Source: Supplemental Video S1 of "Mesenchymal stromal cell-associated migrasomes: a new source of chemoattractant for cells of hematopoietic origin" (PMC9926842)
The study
The authors grow primary, plastic-adherent mesenchymal stromal cells (MSCs) from the bone marrow of healthy donors and ask whether they make migrasomes, large vesicle-containing structures (up to about 3 µm) described in other cell types, and whether these could matter for blood-forming and leukemic cells.

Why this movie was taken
It belongs to the basic description of MSC behaviour in culture, before any blood cells are added. Untreated MSCs were seeded on fibronectin-coated glass-bottom dishes and cultured for 24 h before live imaging at 37 °C and 5% CO2. Single panel, widefield phase contrast, no fluorescent label, so grey levels reflect optical phase differences, not a specific molecule. The printed clock, top right, runs from 0 to 600 min over 61 frames, about 10 min apart (the general methods state 15 min). Scale bar 20 µm.

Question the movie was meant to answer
How does the edge of an MSC change over several hours, and do any structures form around the cell; if so, where, when and how do they change?

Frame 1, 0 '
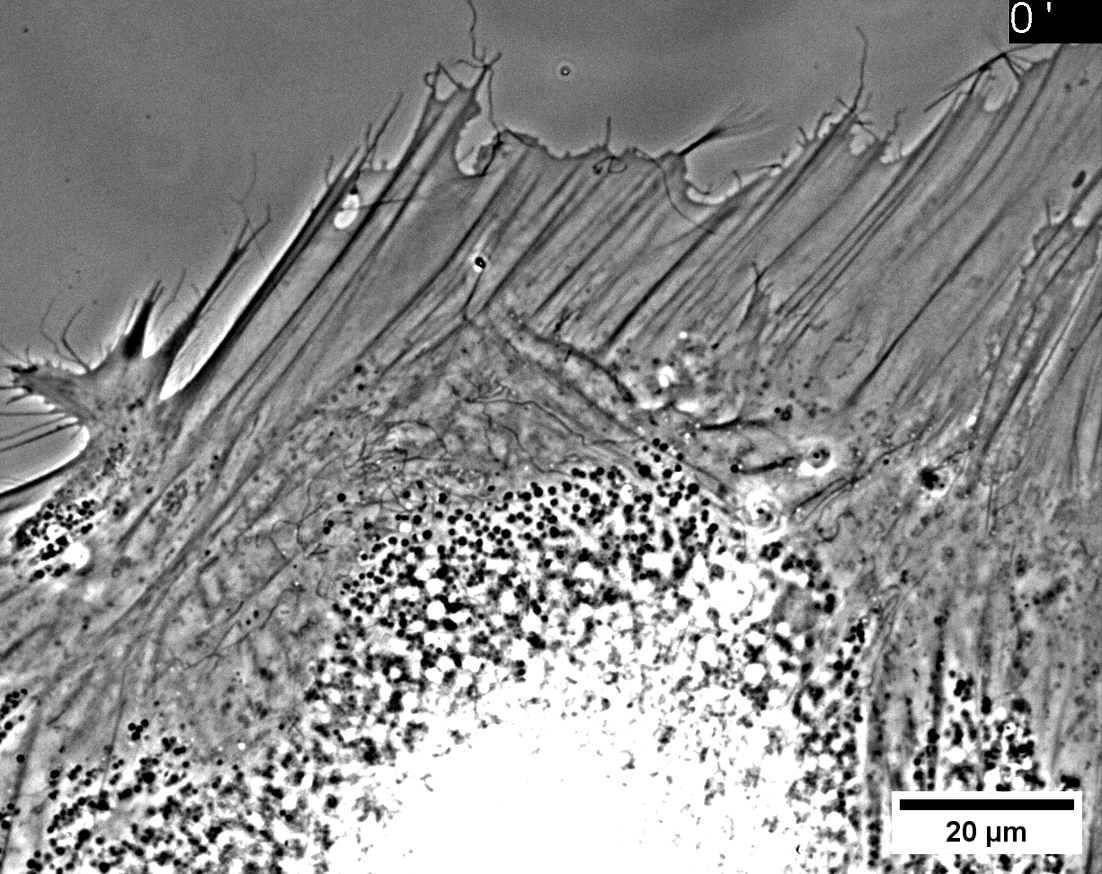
The cell is a bone marrow stromal cell anchored to fibronectin through integrins, and its edge reflects a balance between actin-driven protrusion, adhesion and actomyosin pull. Here it is well spread and under tension: long, straight bundles, almost certainly actin stress fibres, cross the thin lamella toward the margin. The margin bows inward between pointed corners, as expected where adhesions hold and the membrane between them is pulled back.

Behind the lamella, fine wavy threads, probably mitochondria, surround a thick cell body packed with round, phase-dense granules, perhaps lysosomes or lipid droplets. The body is too thick and bright to resolve the nucleus. Further granule clusters and internal borders suggest overlapping neighbours.

Thin, sometimes bent or branched fibres already extend from the corners onto the bare substrate. They may be filopodia pushed outward or retraction fibres left as the edge withdrew; a single frame cannot tell. In other migrating cells, migrasomes swell on retraction fibres, at tips or branch points, and are left behind when the cell moves off. I see no clear vesicle swelling on these fibres yet, so this is a useful baseline. The test is whether the edge withdraws, and whether vesicles then grow on the tethers.

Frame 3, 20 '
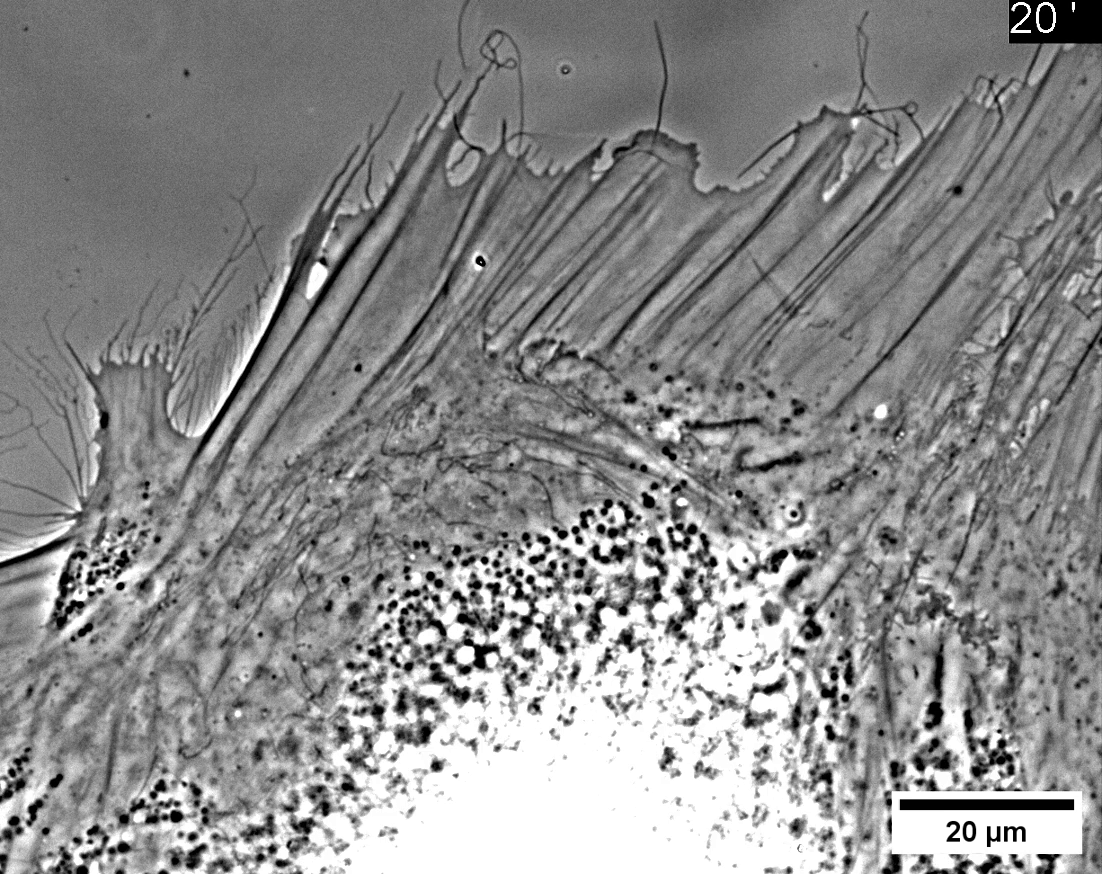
The stromal cell's margin is locally withdrawing and re-extending while most of the lamella stays anchored. On its left flank a lobe pulled back within 10 min, probably as adhesions yielded to actomyosin tension, and left a fan of dark tethers and fine threads. By 20 min a broad lobe fringed with short spikes had pushed back out several micrometres, presumably by renewed actin assembly, while threads still span the adjacent bays. This partly settles the earlier ambiguity: at least these threads are retraction fibres, and new lamella can grow back among them.

Along the upper margin, one corner has receded, leaving a looped fibre, while the mid-edge has bulged slightly outward. The longest fibres change shape between frames, so they are probably free of the substrate for much of their length. A small ring on one could be a coil or a young vesicle; no migrasome is convincing yet.

The granule-rich body has drawn back a few micrometres from the lamella, and curved bundles, perhaps actin arcs, are clearer ahead of it.

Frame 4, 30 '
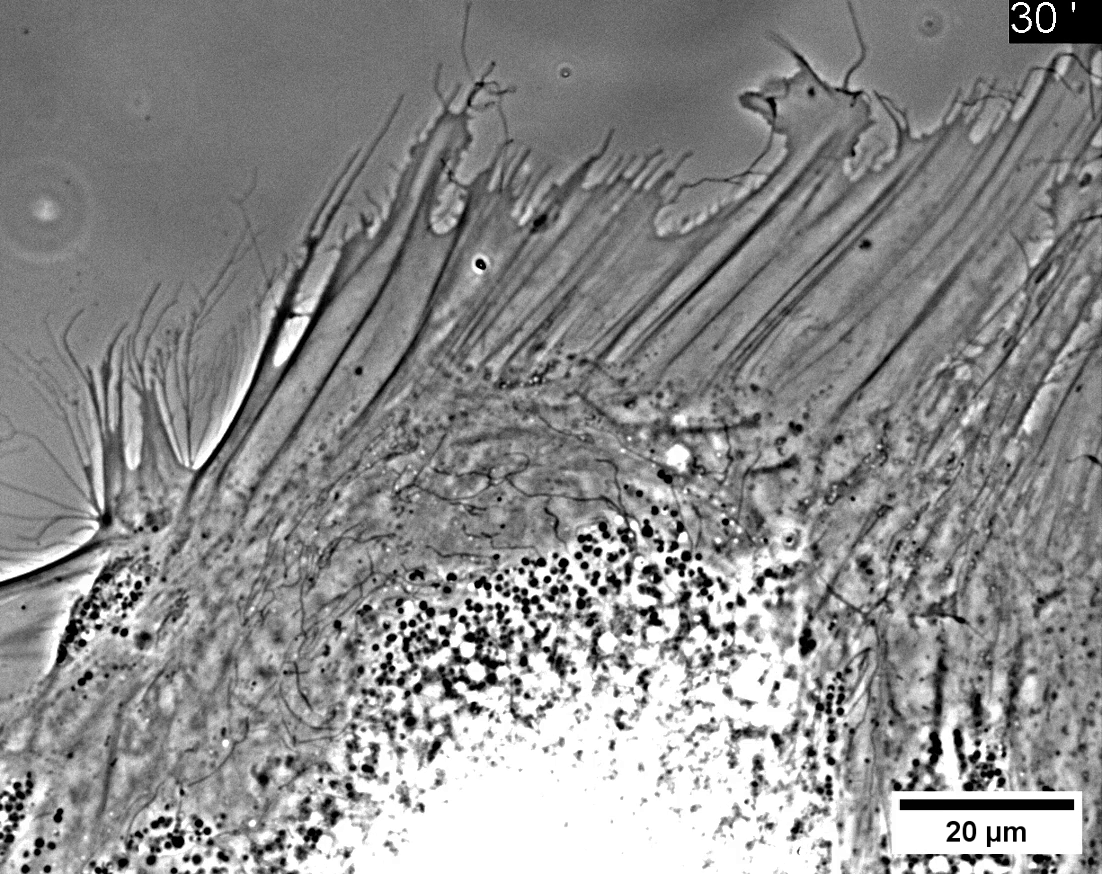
The left-flank lobe has collapsed again, so its re-extension was short-lived. The membrane between its spikes has pulled back roughly 10 µm, leaving stiff fingers and finer tethers fanning from the new bays. These fibres therefore seem to form as lamella withdraws between points that stay attached, probably when new adhesions fail to mature under actomyosin tension. The slit beside the neighbouring stress-fibre bundle has also lengthened.

The upper margin moves in opposite directions within the same 10 min. The mid-edge bulge has receded a few micrometres, leaving a row of short spikes, while the adjacent corner has pushed out a broad, irregular lobe with a dark, possibly folded rim, presumably by local actin assembly. Stress fibres behind both regions persist, so this is local edge turnover without net migration.

The long looped fibre has crumpled and the small ring is no longer recognisable, favouring a coil over a growing vesicle. I see no convincing migrasome. The curved bundles have faded, perhaps through a focus shift.

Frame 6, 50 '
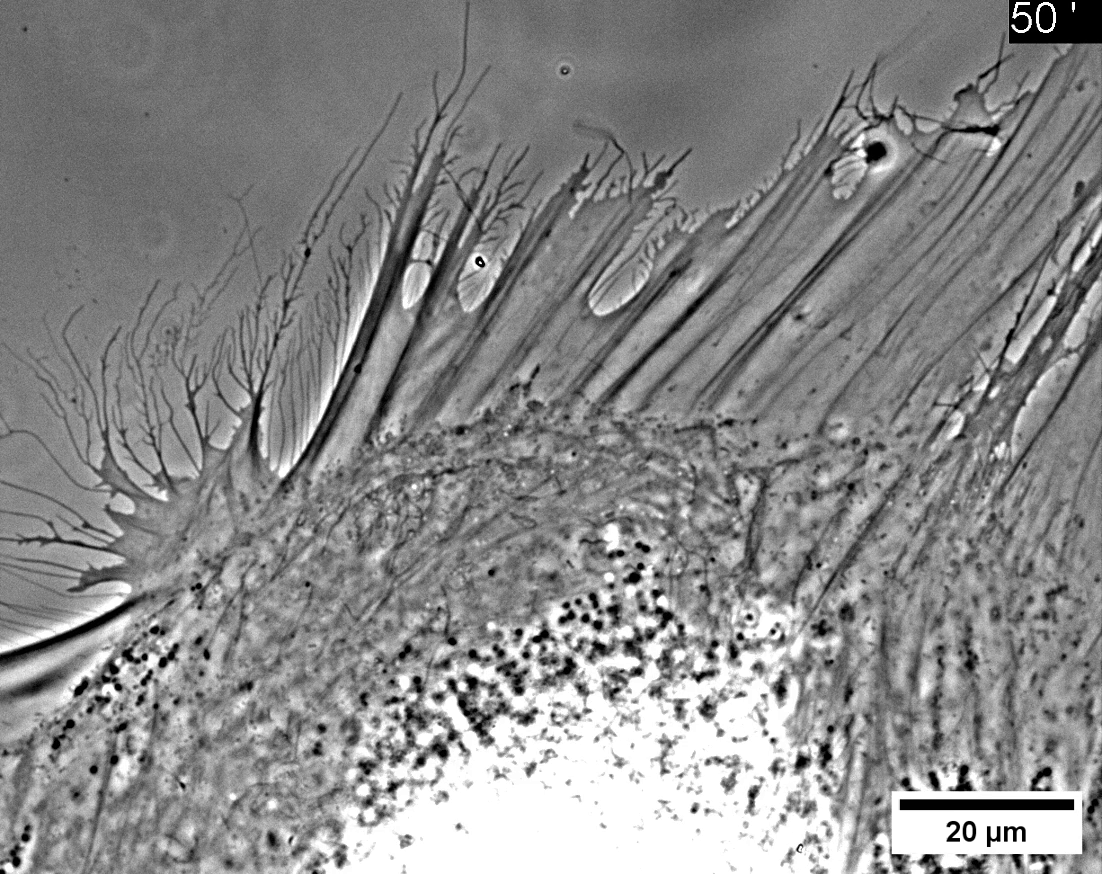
The stromal cell's edge is giving way between its stress-fibre bundles while the bundles hold, as if adhesions at their tips carry the load and the thin lamella between them tears back. By 40 min the left-flank fingers have shrunk to nubs and the strip outside the slit has thinned to a cord, opening a bay strung with tethers. By 50 min several upper notches have deepened to elongated bays crossed by fine threads, and a low, spiky lamella has respread on the left flank, again without net advance.

The left-flank fibres now look branched and finely beaded, though focus has moved toward the substrate, which sharpens them and blurs the granules. The beads could be early swellings, but none has clearly grown.

The broad upper corner lobe shifted sideways, then collapsed into tangled threads. There, a dark body about 2–3 µm wide appears by 50 min; it could be a shed fragment, a migrasome candidate or settled debris. Persistence on a tether would help decide.

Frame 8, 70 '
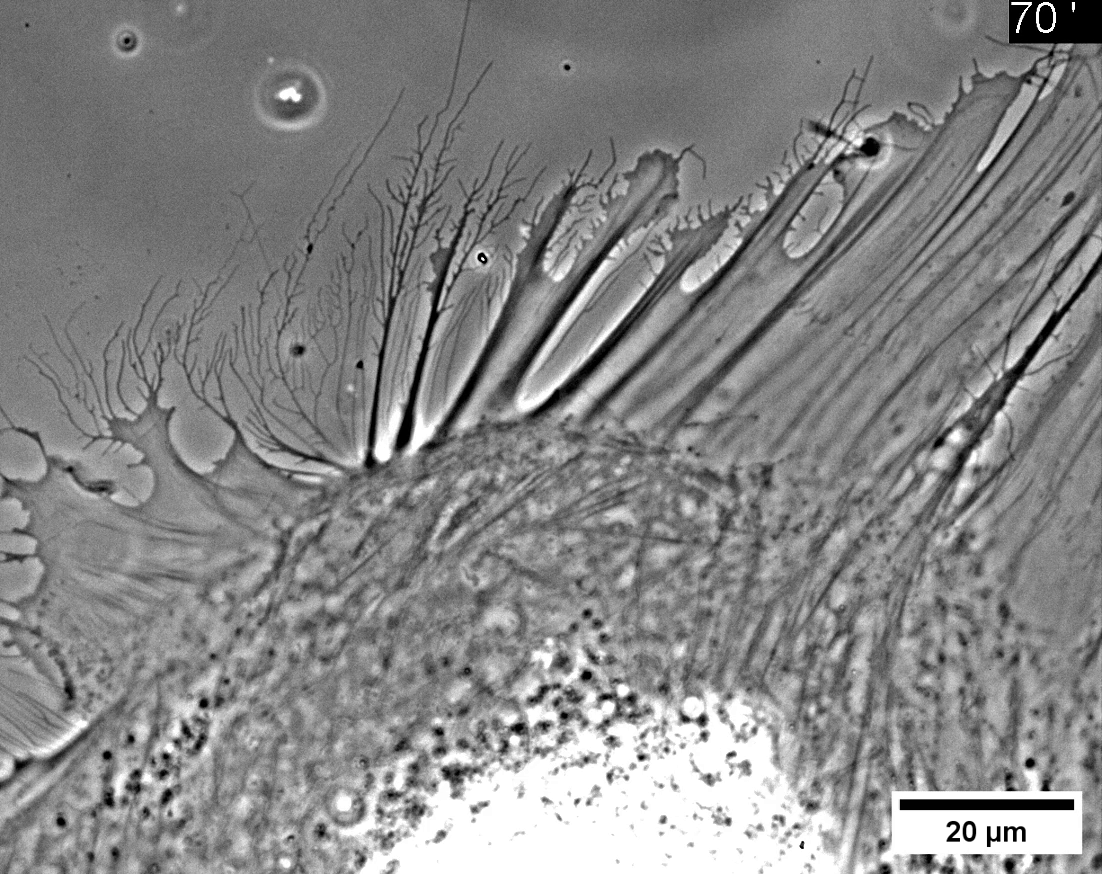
The upper-left lamella is now failing as a sheet: its bays have run another 13–17 µm inward along the stress-fibre bundles, some reaching the thick cell body. The two leftmost bundles have thinned to dark cords ending in branched, tree-like tethers. The branches remain where the edge had been anchored, so these are retraction fibres, probably held by residual integrin adhesions. The granule-rich body has drawn back about 9 µm, consistent with actomyosin pulling it away from this side.

The left flank does the opposite. A small lobe at 60 min becomes a broad, scalloped lamella by 70 min, presumably through actin assembly on fibronectin, and envelops part of the old tether field.

The dark body at the upper corner persists without clear growth as lamella refills around it. A few dark beads kept their places while the edge withdrew past them, making them migrasome candidates. The small ring beside them is not one: it has been equally distinct and about 1 µm wide at this spot since 0 min, when intact lamella covered it, so it is probably a mark on the glass. Drifting debris nearby leaves the beads' origin uncertain, especially for a dark body first seen among the left tethers at 70 min.

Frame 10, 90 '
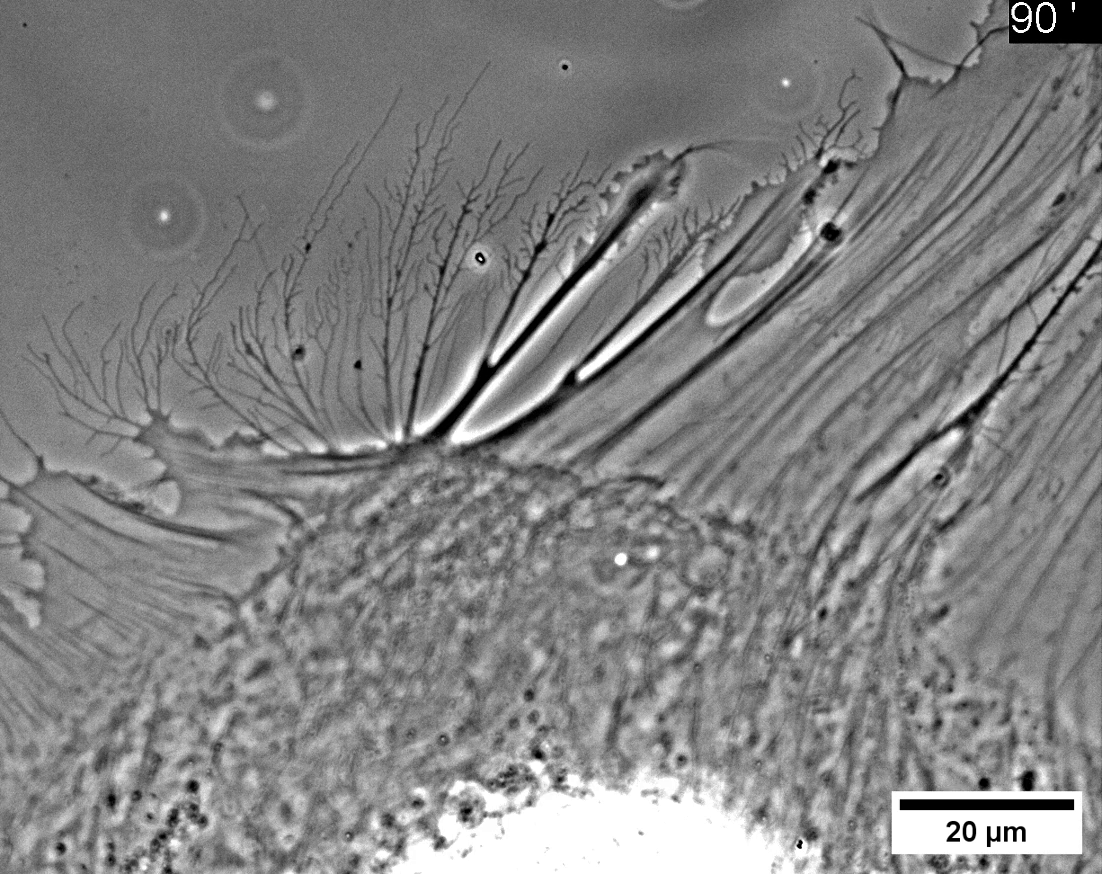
The stromal cell is turning its upper-left lamella into retraction fibres strip by strip. The two cords noted at 70 min have thinned to fine, branched fibres, and the next strips have become dark cords, with two now merging at their bases. The bays have deepened by roughly 7–16 µm, so sheet, strip, cord and fibre look like successive stages spreading along the margin. The tree-like branches barely move, so their anchors probably hold while tension draws cytoplasm inward. The granule-rich body has withdrawn about another 10 µm.

Elsewhere the edge respreads: the left-flank lamella has filled its lower bay and now has a taut margin, while the far upper corner has closed its slit and advanced several micrometres.

The upper-corner dark body moved about 10 µm inward with the cell, so it is more likely surface-bound debris or a shed fragment than a substrate-held migrasome. The left-side dark bodies stay in place without clear growth, and remain unproven candidates.

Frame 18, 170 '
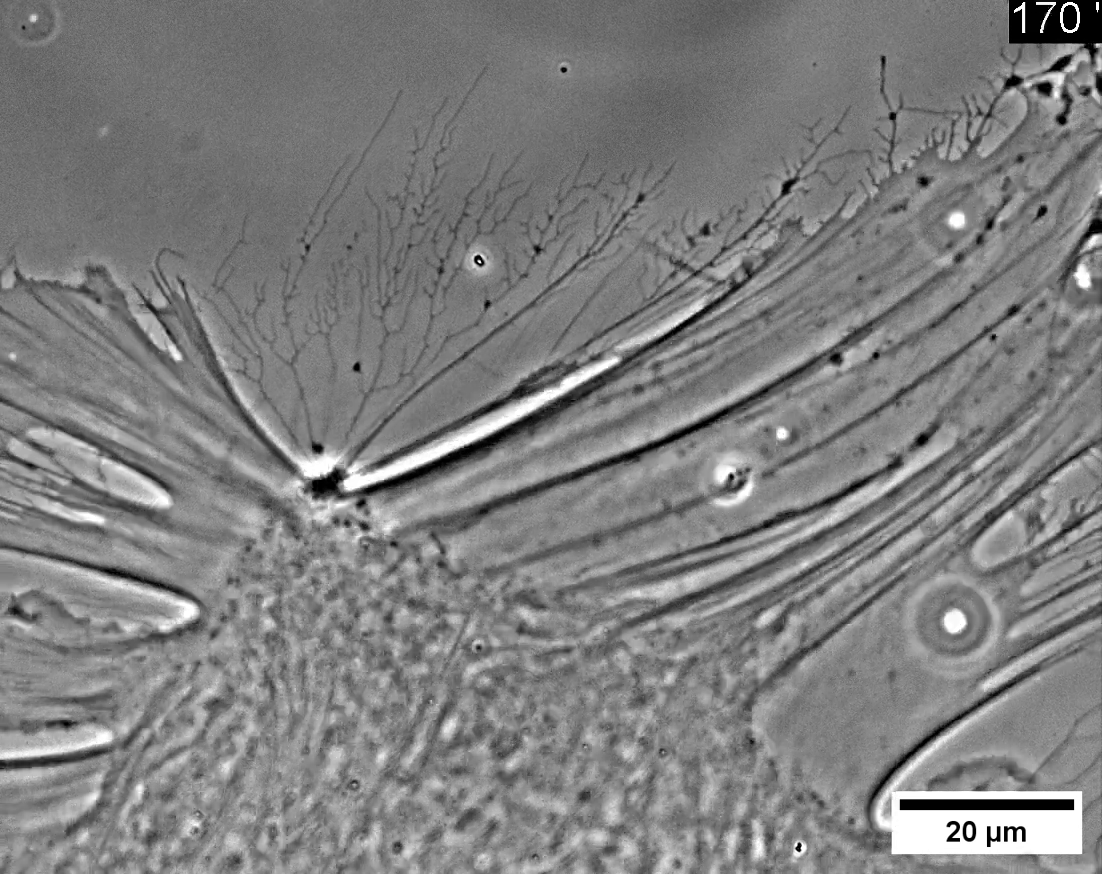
The stromal cell keeps withdrawing from its upper flank while its left flank respreads. Strips of lamella thin to cords and then fibres, and the fibre bases have gathered into one dark node, about 13 µm from where they met the edge before. Outer fibre tips stay put, so anchorage persists as actomyosin probably reels in their bases. The bright cell body leaves view by 130 min, suggesting it is moving away.

The left lamella advances roughly 20 µm by 120 min, covering older fibres, but by 170 min it too is splitting into strips. Further bays open on the right.

The dark body from the upper corner travels inward nearly 60 µm by 160 min, at just under 1 µm/min, and a second particle follows. This strongly favours surface cargo carried by rearward cortical flow over a migrasome.

The two left-side dark bodies now part ways. The larger, first seen at 70 min, meets the advancing left margin by 120 min and slides into the node's notch by 140 min, so it was loosely held cargo or debris. The smaller stays fixed without clear growth. Dark swellings about 1 µm wide now mark branch points where cords thinned; they could be young migrasomes or trapped cytoplasm.

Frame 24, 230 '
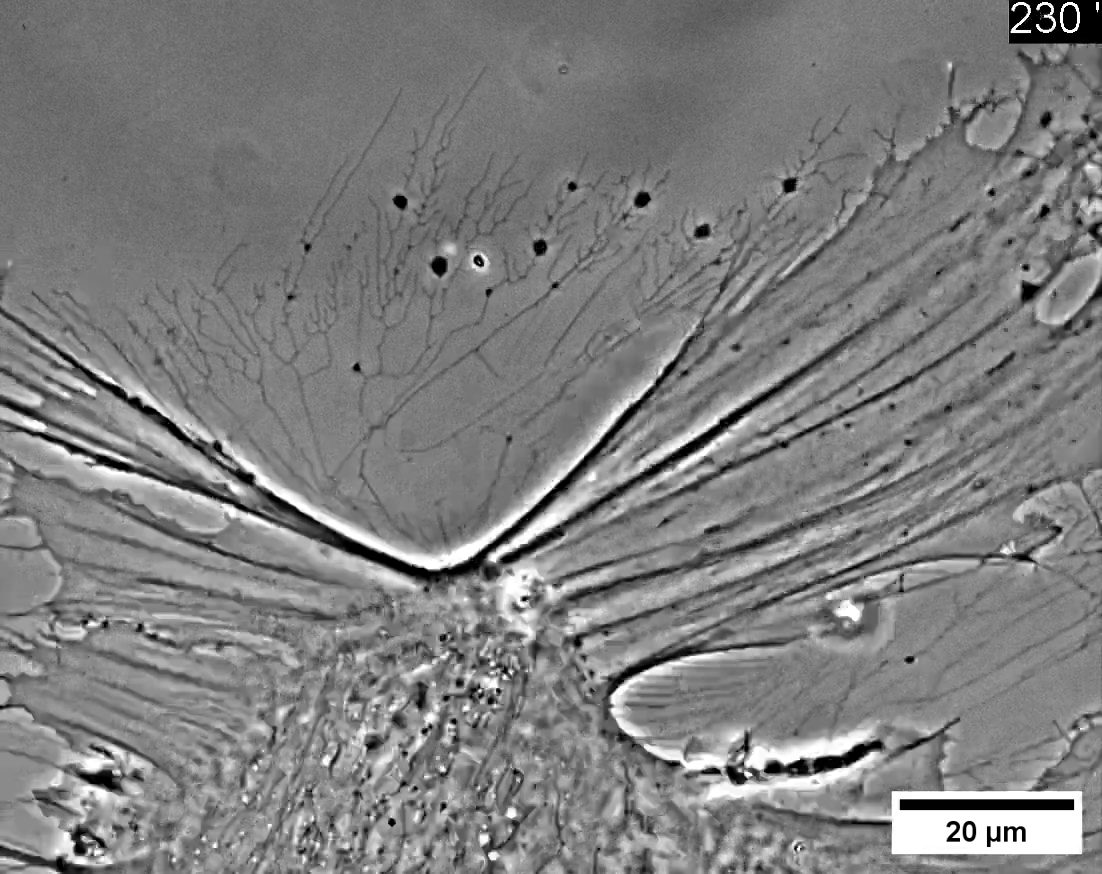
The stromal cell has left part of its fibre network behind, and vesicles are now growing on it. Several swellings at fibre tips and branch points rounded up in place over the hour, some roughly doubling in width. With two bodies that became visible around 200–210 min, the network now carries about seven, roughly 1–2 µm wide. Gradual enlargement at fixed sites on retraction fibres strongly favours migrasomes, although phase contrast cannot show their contents. A fixed mark on the glass kept its size meanwhile, so focus alone does not explain the growth. The small left-side dark body did not enlarge, so it is now a weak candidate.

The fibre node was drawn about 16 µm back and had opened into a smooth, taut arc by 200 min, probably pulled by actomyosin. It then hardly retreated for 30 min, so the vesicles went on swelling while the edge stood still. Many branches stay anchored but no longer visibly reach the cell.

On the right, a bay deepened about 16 µm after 200 min; on the left, one opened, then lamella largely refilled it. A bright surface particle moved inward about 25 µm within 20 min, then stalled at the granular body, again consistent with rearward flow.

